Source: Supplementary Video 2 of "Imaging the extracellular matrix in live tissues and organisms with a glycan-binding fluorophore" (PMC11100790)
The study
The authors make a small-molecule dye designed to stay outside cells and to become brighter and red-shifted when it binds reversibly to glycans, the sugars carried by most extracellular matrix components. They test it on purified matrix, cultured cells, excised tissues and several live organisms.

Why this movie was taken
It is part of the tests in non-mammalian animals. A zebrafish larva, 8 days post fertilization, was anaesthetised with MS-222 and embedded in agarose with the tail freed. Rhobo6 (5 µM) was added to the water, and the tail fin was cut with a fine tungsten needle so that dye could enter. Imaging began after about 30 min of incubation. Single panel; grey levels show Rhobo6 fluorescence. The field covers the tail, including the notochord. The printed clock runs from 0 to 95 min over 20 frames (about 5 min apart if evenly spaced). Scale bar 100 µm. Whether frames are projections is not stated in the text available.

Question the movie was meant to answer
Where does dye signal appear in the injured tail, and how do the signal and the tail's shape behave over time?

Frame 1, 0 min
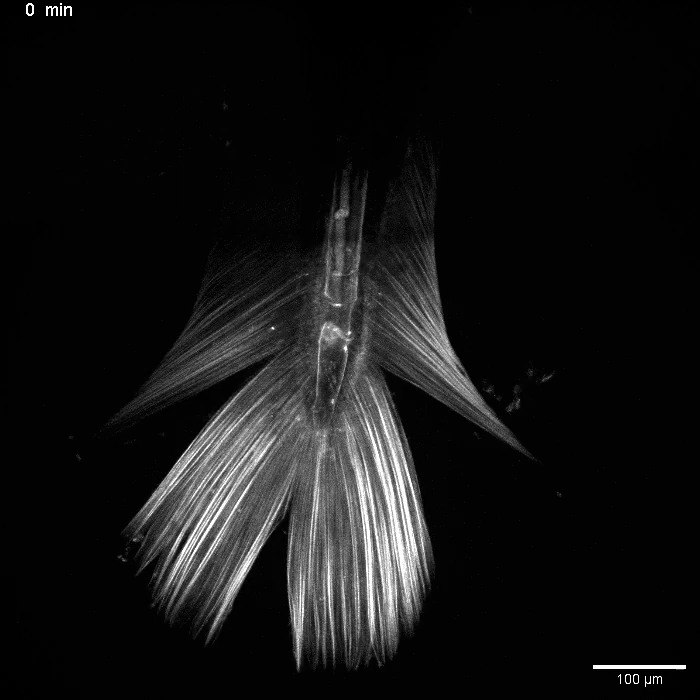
The larval tail fin is a thin double sheet of epidermis held open by extracellular matrix. In zebrafish, its main stiffeners are actinotrichia, tapered rods of collagen and actinodin proteins that fan out beneath the epidermis and are made and maintained by neighbouring cells. Along the axis runs the notochord, large fluid-filled cells pressurised inside a collagen-rich sheath, which makes it a stiff but flexible rod. Intact epidermis is a barrier, so the cut gives Rhobo6 a way in; the test is which matrix it then reaches and binds, and how the wounded tissue moves.

The dye has already entered during the 30-minute incubation. Rhobo6 picks out fine, near-parallel fibres radiating toward the fin margin, almost certainly actinotrichia, and traces the notochord's edges, as expected for its sheath, while much of the notochord interior stays dimmer. The fin is split into separate lobes by deep clefts, probably needle cuts that have gaped open. The notochord outline is interrupted and offset near the fin base, suggesting that it was damaged too. Signal fades toward the trunk, where dye may not yet have penetrated, although thicker tissue or focal depth could also explain this. One frame cannot show whether labelling has reached a plateau.

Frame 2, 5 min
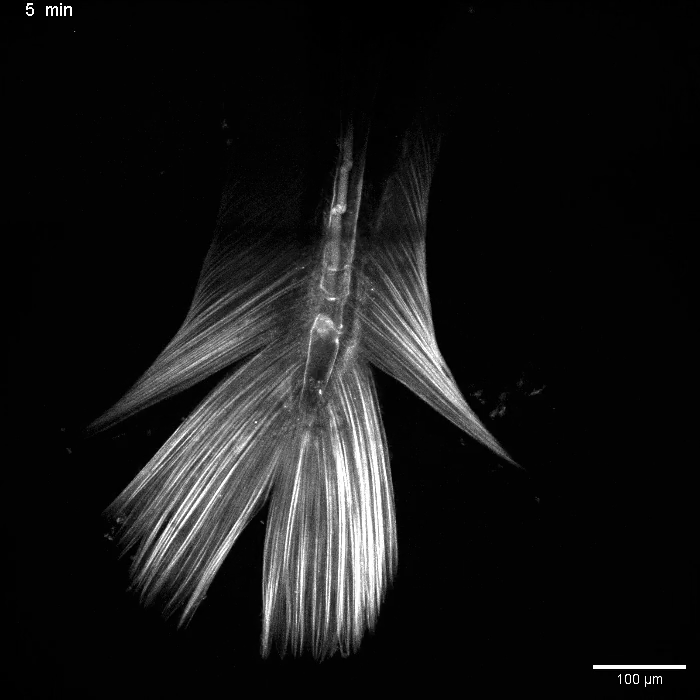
The tail is bending to one side while its notochord narrows. The proximal notochord moves about 3–8 µm, increasingly toward the break, the damaged distal segment 11–17 µm, and the fin tip roughly 40 µm, carrying its lobes with it. Most of the added angle appears across the break, which acts as a hinge in this interval.

About 120 µm trunkward of the break, the notochord's outline shrinks from about 33 to 27 µm. In intact larvae, fluid-filled vacuoles make the notochord a hydrostatic scaffold (PMC7012607), so loss of internal pressure through the wound could both slim the rod and let uneven tissue tension bend it. A roll of the tail or a changed focal level would also alter the apparent width. Actinotrichia stay in register and the clefts remain open.

Rhobo6 now outlines the notochord 40–50 µm farther toward the trunk, well beyond its own movement. The proximal lobes gain most, by roughly 35–50% near their bases, and the internal strand more than doubles; the distal fibres change by only a few percent. Dye therefore seems to be spreading trunkward from tissue that was labelled first.

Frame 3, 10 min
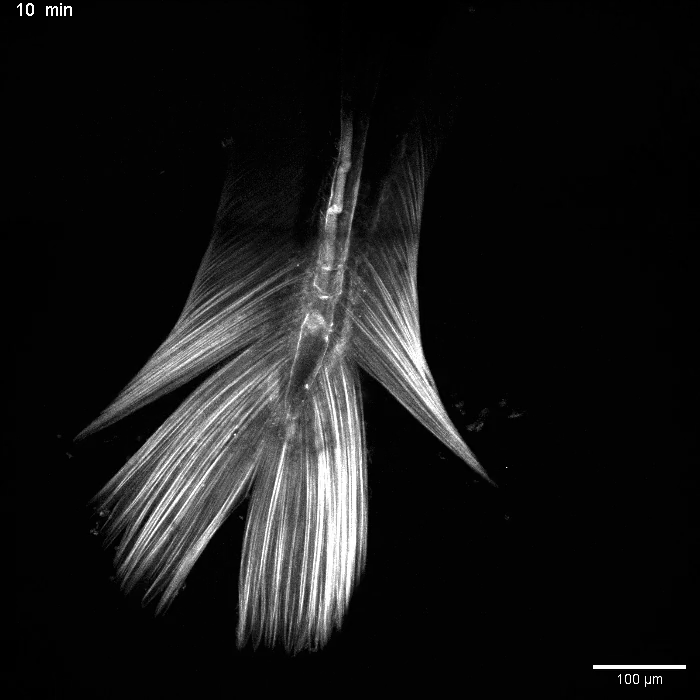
The tail keeps bending the same way, and the bend now extends well trunkward of the break. The strand's middle node holds still, the notochord's cut end moves about 9 µm, the distal segment 10–15 µm and the distal fin edge about 30 µm. The notochord above the break tilts by nearly 3°, almost as much as the segment beyond it. The damaged junction is therefore not the only hinge: a long stretch of weakened notochord is swinging from a pivot nearer the trunk. Graded displacement also argues against simple drift.

On the inner side of the bend, the notochord's sheath lies pressed close to its internal strand, and the outline stays narrow, near 26 µm. A rod that has lost pressure would buckle on its compressed side like this, although muscle pull could do the bending.

The cleft between the inner proximal and distal lobes narrows as the lobes are swung together. Actinotrichia stay continuous and ordered, arching at the fin base.

Rhobo6 brightens along the internal strand and inner proximal lobe by about 30%, and a little along many distal fibres, consistent with continuing entry and binding. The abrupt brightness step across some distal fibres may instead reflect focus, overlap or image tiling.

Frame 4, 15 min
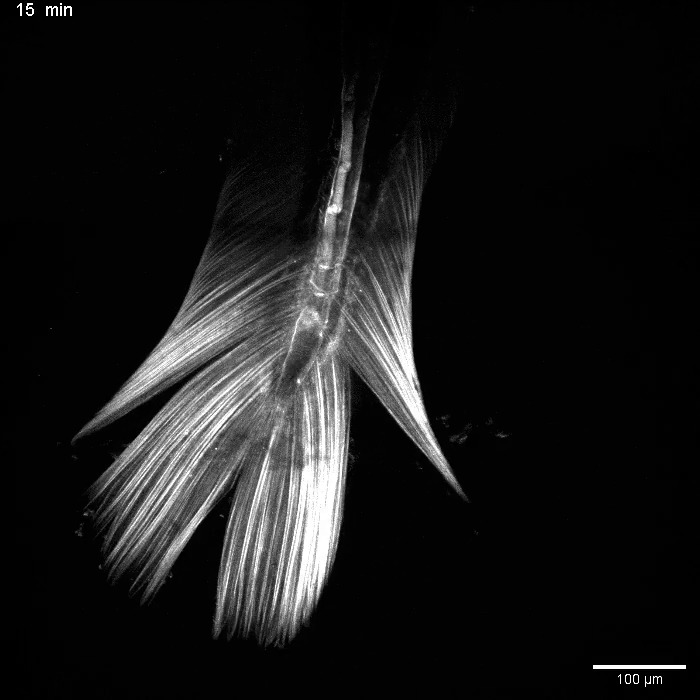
The tail keeps bending, more slowly near the break, where the distal segment moves about 10 µm against 17 and 15 µm before. The fin tip still swings about 25–30 µm. The cut end of the proximal notochord moves about 5 µm, and the rod tilts by roughly 2.5° on both sides of the break, so the damaged junction itself hardly folds further. The weakened notochord is bending as a whole from nearer the trunk. Slowing fits viscoelastic tissue settling after loss of axial support, but fading muscle pull would look the same.

The internal strand shortens slightly between its nodes and the break, by about 5% since the start. Tissue contracting along the axis could do this, as could tilt out of plane. In other zebrafish larvae the trunk contracts lengthwise after tail excision (PMC6167316).

On the outer side, the proximal lobe sweeps inward and tailward by over 30 µm at its tip. The inner proximal lobe barely moves while the distal lobe closes on it, and their cleft begins to shorten from its base. Actinotrichia stay aligned.

Rhobo6 reveals another 30–35 µm of notochord trunkward, consistent with dye spreading, although focus could contribute. The sharp step across distal fibres stays horizontal as they tilt, favouring an imaging origin.

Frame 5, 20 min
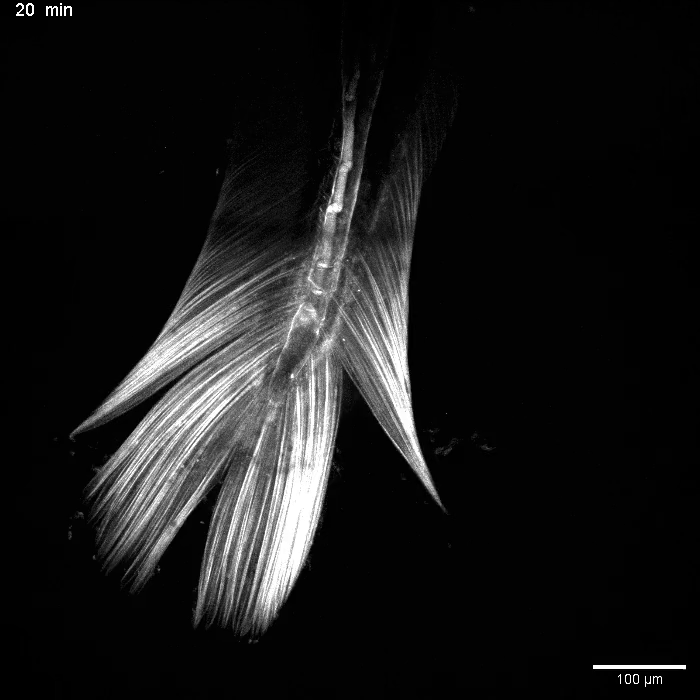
The tail keeps curling, with its notochord nearing a halt before its fin does. The distal notochord segment moves about 8 µm and the cut end of the proximal notochord 3 µm, while the fin tip still swings about 25 µm. The fin is therefore now moving partly on its own.

Its outer distal lobe travels about 25 µm but its inner lobe only about 15 µm, so the cleft between their tips narrows from about 90 to 77 µm. The inner lobe may be meeting resistance as it crowds toward the inner proximal lobe, which moves only a few micrometres; the base of the cleft between those two closes by another 20 µm or so. The outer proximal lobe's tip again sweeps inward and tailward by about 30 µm. Actinotrichia remain continuous and closely aligned while curving, as flexible rods held in a shared matrix should. Overlapping margins or sealing could each explain the closing cleft base.

The notochord's outline stays narrow, with its inner wall close to the strand. Rhobo6 labelling extends another 15–25 µm trunkward and strengthens there, so spread continues. The outer distal fibres are too bright to judge further binding.

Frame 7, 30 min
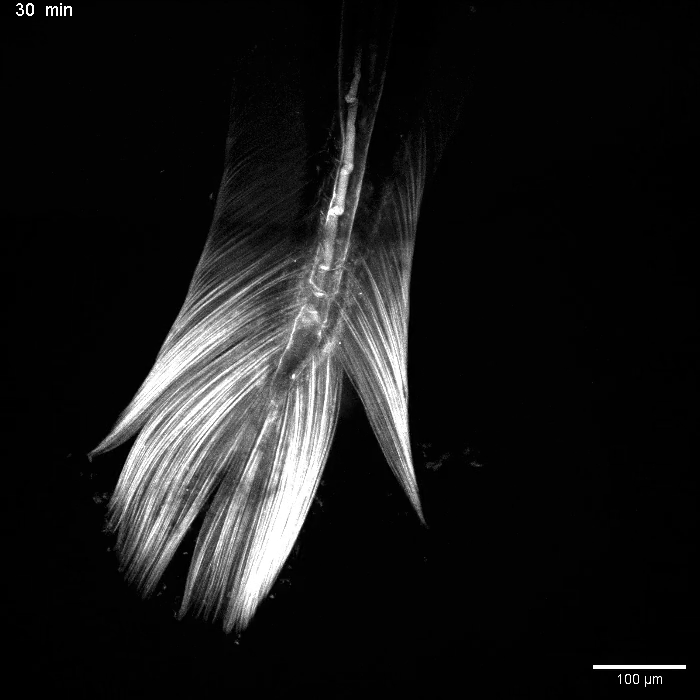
The tail's bend has nearly stopped, and the fin is now closing like a fan. The distal notochord segment stays within a few micrometres. The outer distal lobe swings about 15–20 µm in the first five minutes, then holds. The inner distal lobe first pauses, then reverses toward the midline, so the distal tips approach from about 77 to 41 µm apart. The inner proximal lobe's tip sweeps inward and tailward by about 30 µm, mostly in the second half, and the outer proximal lobe also moves inward.

Convergence from both sides, with a still axis, cannot come from axial bending alone. Contraction within the fin could draw the rods together: in other zebrafish work, fin mesenchymal cells hold several actinotrichia with their pseudopodia and can bundle them (PMC7591588). Those cells are unlabelled here, and lobes curling out of plane would look similar.

The cleft between the inner proximal and distal lobes closes like a zip, its base running about 55 µm toward the tip. Overlap and sealing cannot be told apart.

Actinotrichia look brighter in the inner lobes, but total distal-fin signal rises only a few percent, so tighter packing probably explains most of it. The labelled notochord reaches roughly 15–30 µm farther trunkward.

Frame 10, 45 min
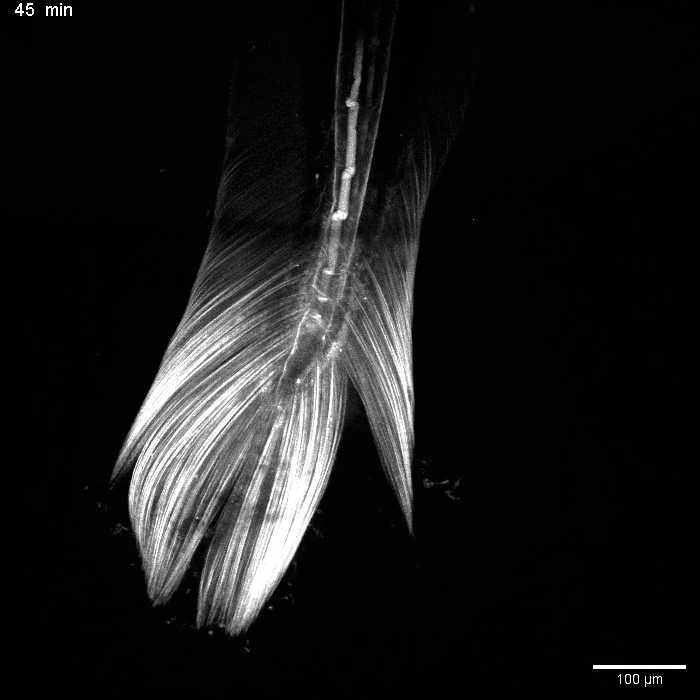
The fin lobes are each tapering on their own while the notochord begins to regain its width. Over the first ten minutes or so, the inner distal lobe's broad, frayed end, about 90 µm across, gathers into a point as its actinotrichia arch together. The outer distal lobe's end narrows more modestly, and the inner proximal tip moves inward and tailward by nearly 40 µm. Because the lobes narrow individually, the force probably acts within them, though margins rolling out of plane remains possible. The inner proximal cleft is now closed almost to its tip, by overlap or sealing; the mouth between the distal lobes stays open.

The notochord slides 4–7 µm tailward. Its narrowed stretch widens from about 25 to 30 µm: the inner wall, which was dented against the strand with a sharp kink, moves back outward, first at the trunkward side. Recovering pressure could push it out, although relaxing compression or a changed focal level could contribute. In the last five minutes the outer distal tip swings back by about 13 µm, so unbending has started.

Rhobo6 extends about 25–35 µm farther trunkward and brightens severalfold there, so dye spread continues. The fin fibres' brightness changes little overall.

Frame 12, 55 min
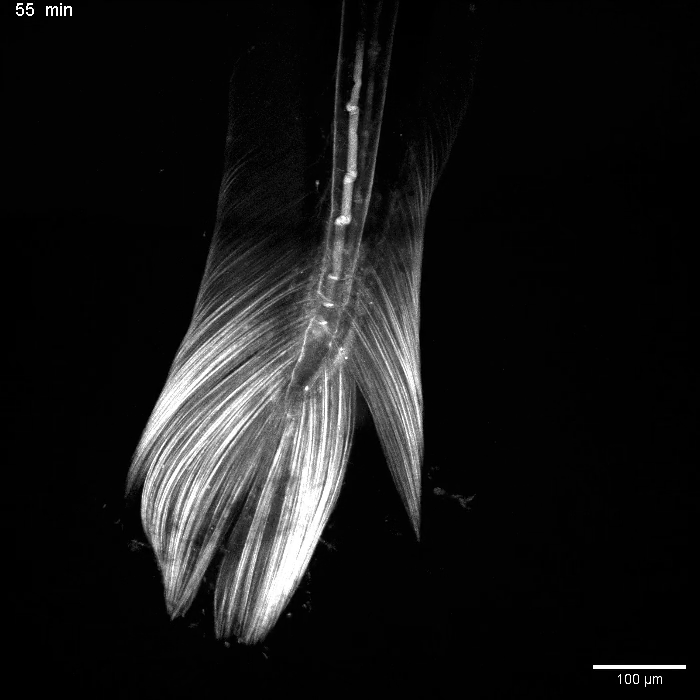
The tail is now straightening as its notochord widens. The strand's nodes slide about 5 µm tailward, the cut end of the proximal notochord moves about 9 µm and the distal segment about 11 µm, while both distal lobe tips swing back about 20 µm. The rod tilts back by roughly 2° on both sides of the break, so the whole notochord is rotating from nearer the trunk.

Its formerly narrow stretch widens from about 30 to 39 µm, the inner wall moving away from the strand and losing its kink. Straightening and widening together are what partial recovery of internal pressure would produce. Changing muscle tone or tissue tension could instead unbend the axis and pull the wall flat, and a roll of the tail could change the apparent width.

The fin's gathering has largely paused. The distal lobes swing together with their tips equally far apart, while the outer proximal lobe now moves outward by roughly 10 µm. The inner proximal and distal lobes stay pressed together as the tail unbends. Actinotrichia keep their curved, packed order.

Rhobo6 falls about 7% across the distal fin but still advances some 30 µm along the notochord, nearly to the trunkward edge of the field. Bleaching or dye loss may now exceed new binding in the fin.

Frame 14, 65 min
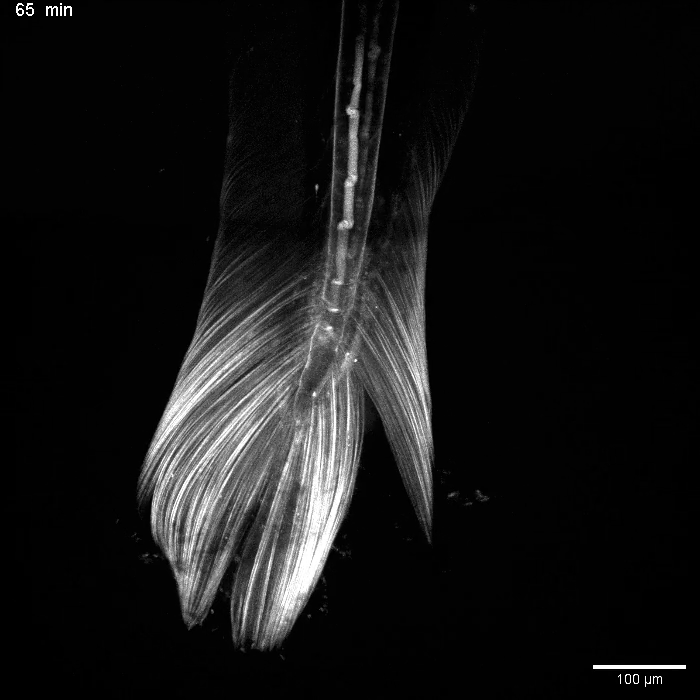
The tail keeps straightening, then almost stalls: most of the unbending falls in the first five minutes, when both distal lobe tips swing back about 16 µm, against only about 5 µm afterwards. Over the whole interval the strand's nodes slide about 5 µm tailward, the cut end of the proximal notochord moves about 8 µm and the distal segment about 10 µm. Both parts tilt back toward the axis together. Some loose particles beside the fin shift with it, so movement of the surrounding medium may also contribute.

The notochord's narrow stretch fills out further, from about 39 to 42 µm, and widening now reaches closer to the break. That order, trunkward stretch first, would fit fluid or tissue pressing tailward from the intact notochord, but the pressure is not measured.

All four lobes travel the same way, including the outer proximal lobe, which moves about 13 µm farther outward. The distal tips stay equally far apart and the actinotrichia remain curved and continuous. The floor of the cleft between the distal lobes now carries faint signal, from overlapping tissue or a thin bridge.

Rhobo6 falls about 8% across the distal fin, while the far trunkward notochord still gains. A second, fainter strand beside the first becomes slightly clearer as the notochord widens.

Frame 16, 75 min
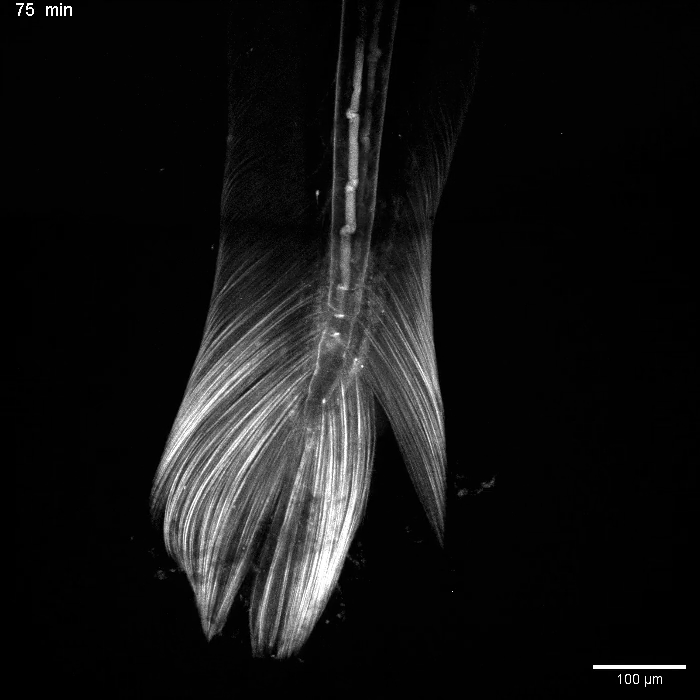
The tail resumes straightening at a steady pace: both distal lobe tips swing back roughly 12 µm in each five-minute step, about 25 µm in all. The previous near-stall was therefore a pause rather than a final mechanical balance. Movement grows from about 5–6 µm at the strand's nodes to 9 µm at the cut end and 12 µm in the distal segment. The angle at the break does not close, so the notochord is rotating as a whole from a pivot nearer the trunk. Particles near the inner lobe follow it, but a cluster beside the outer proximal lobe moves trunkward, arguing against uniform drift of the medium.

The notochord's once-narrow stretch is now an almost straight-walled tube about 43 µm wide and gains little more, while the part nearer the break still widens slightly. Recovered pressure remains a good candidate for the straightening; muscle tone and tissue tension could also drive it.

The lobes are carried together without further gathering. The distal tips keep their spacing, the outer proximal lobe moves another 15 µm outward, and the actinotrichia stay ordered.

Rhobo6 falls about 9% across the distal fin, while the far trunkward notochord brightens by roughly 15%. Dye is still arriving there even as fin signal drops through bleaching, dye loss or focus.

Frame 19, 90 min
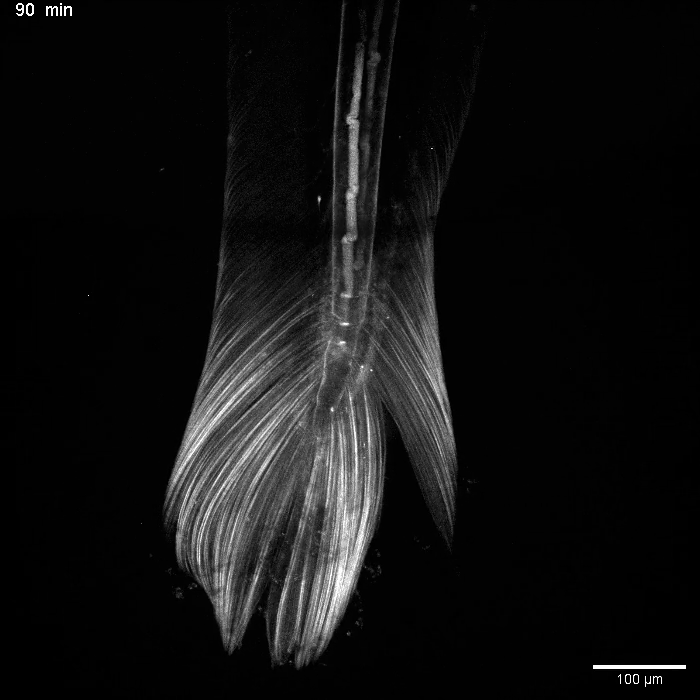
The tail keeps straightening in a linked but uneven movement: over 15 minutes both distal lobes swing back roughly 20–27 µm, fastest in the middle five minutes. The damaged notochord segment moves about 12 µm, partly sideways, whereas the proximal notochord's internal strand slides about 7–10 µm almost purely tailward. The notochord above the break has now returned close to its starting tilt, while the distal segment remains a few degrees off. The axis is advancing slightly as well as unbending. Recovered notochord pressure, muscle tone or shifting tissue tension could drive this; tailward slip within the agarose may add to it. The notochord's width holds near 43–45 µm.

The inner proximal lobe follows by nearly 20 µm, but the outer one moves about 10 µm and almost stops at the end. The distal tips keep their spacing and the actinotrichia stay continuous and ordered. The inner cleft remains closed and the distal cleft's floor stays faintly labelled, so overlap or thin bridging is possible.

Rhobo6 falls about 16% across the distal fin, continuing its steady decline. Nearby debris also fades, so focus may contribute, but the far trunkward notochord does not dim, which makes a uniform loss of light unlikely. The second notochord strand becomes clearer, through slow dye spread or focus.

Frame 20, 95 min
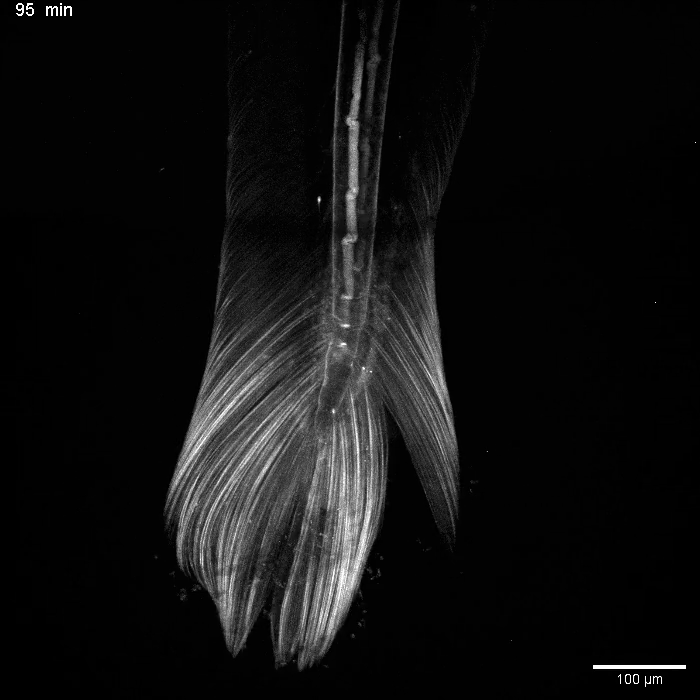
The tail's straightening has nearly stalled. Both distal lobe tips swing only about 3–5 µm further, while the damaged notochord segment moves 2–3 µm and the proximal notochord's internal strand about 1 µm. Debris beside the outer proximal lobe shifts by a few micrometres too, but a particle near the trunkward edge of the field stays still, so the whole preparation has not simply shifted. An earlier stall proved temporary, so this one need not mark a final mechanical balance; muscle tone, tissue tension and notochord pressure remain unresolved as drivers.

The axis ends nearly straight above the break, with the notochord a smooth tube about 45 µm wide, whereas the distal segment keeps a tilt of about 5°. The fin stays gathered: its distal tips are about 44 µm apart, its actinotrichia curved, continuous and ordered. The mouth between the distal lobes is open, but its floor carries faint signal and the inner proximal lobe lies against its neighbour, so sealing cannot be judged.

Rhobo6 still marks the actinotrichia, notochord edges and internal strand, with fin signal about 5% lower and no clear further spread. The second strand now looks slightly fainter, which weakens slow dye accumulation as the reason for its recent clarity and favours focus.

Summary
The larval tail fin is two epidermal sheets over collagen-rich actinotrichia, beside a notochord normally stiffened by pressure within its sheath. Cutting admitted Rhobo6, which by 0 min already marked fin fibres, almost certainly actinotrichia, and the notochord's edges. From 0 to about 25 min the tail bent: the break hinged at first, then the notochord above it swung by a total of about 9°, while its outline narrowed from about 33 to 25 µm and its inner wall dented. From about 20 to 45 min the fin lobes gathered, their rods arching together and the inner proximal cleft closing. From about 40 min the notochord widened to about 45 µm and straightened, with pauses, back to its starting angle above the break; the lobes stayed gathered. Actinotrichia remained continuous and ordered, as flexible rods in a linked matrix. Notochord labelling spread trunkward to the field's edge by about 60 min. Fin signal rose early, peaked around 35–45 min, then fell steadily by nearly 40%. Tissue contraction, muscle tone and changing notochord pressure are possible drivers, but none is labelled.

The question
The movie answers this partly. Location is clear: Rhobo6 marks the presumed actinotrichia, notochord edges and an internal notochord strand (0, 45, 95 min). Shape is also clear: bending (0–25 min), gathering (20–45 min), then straightening (40–95 min), nearly complete above the break but leaving the distal segment tilted about 5°. The inner proximal cleft is closed almost to its tip by 45 min, and the distal cleft's floor carries faint signal from about 65 min; overlap or sealing could explain either. Dye behaviour differs by place: fin signal falls while the far trunkward notochord still gains until about 75–90 min, so spread and loss run together. Packing, saturation, focus and bleaching limit finer kinetics. Without an uncut control or cell markers, the movie cannot establish entry route, binding specificity or what drives the movement.

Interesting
First, the notochord narrows and dents on the inside of the bend (0–30 min), then widens as the tail straightens (40–75 min), the trunkward stretch first. Loss and recovery of pressure would link shape and stiffness. I am confident the outline changes, less so that volume does, because roll or focal depth alters apparent width. Test with optical sections, vacuole reporters and notochord puncture alone, under muscle paralysis and with fiducial beads.

Second, each distal lobe tapers while its actinotrichia bow together (15–45 min), and the lobes stay gathered while the axis straightens, so bending and gathering may have separate drivers. Fin mesenchymal cells can hold and bundle these rods (PMC7591588), but out-of-plane curling is possible. Test with three-dimensional imaging, actomyosin reporters and myosin inhibition.

Third, the notochord's internal strand is jointed, with bright nodes roughly 50–75 µm apart (10–95 min). Dye may fill spaces between vacuolated cells or label damaged ones; the structure is real, its identity a guess. Combine vacuolated-cell and sheath-cell reporters with inert dextran and optical sections.

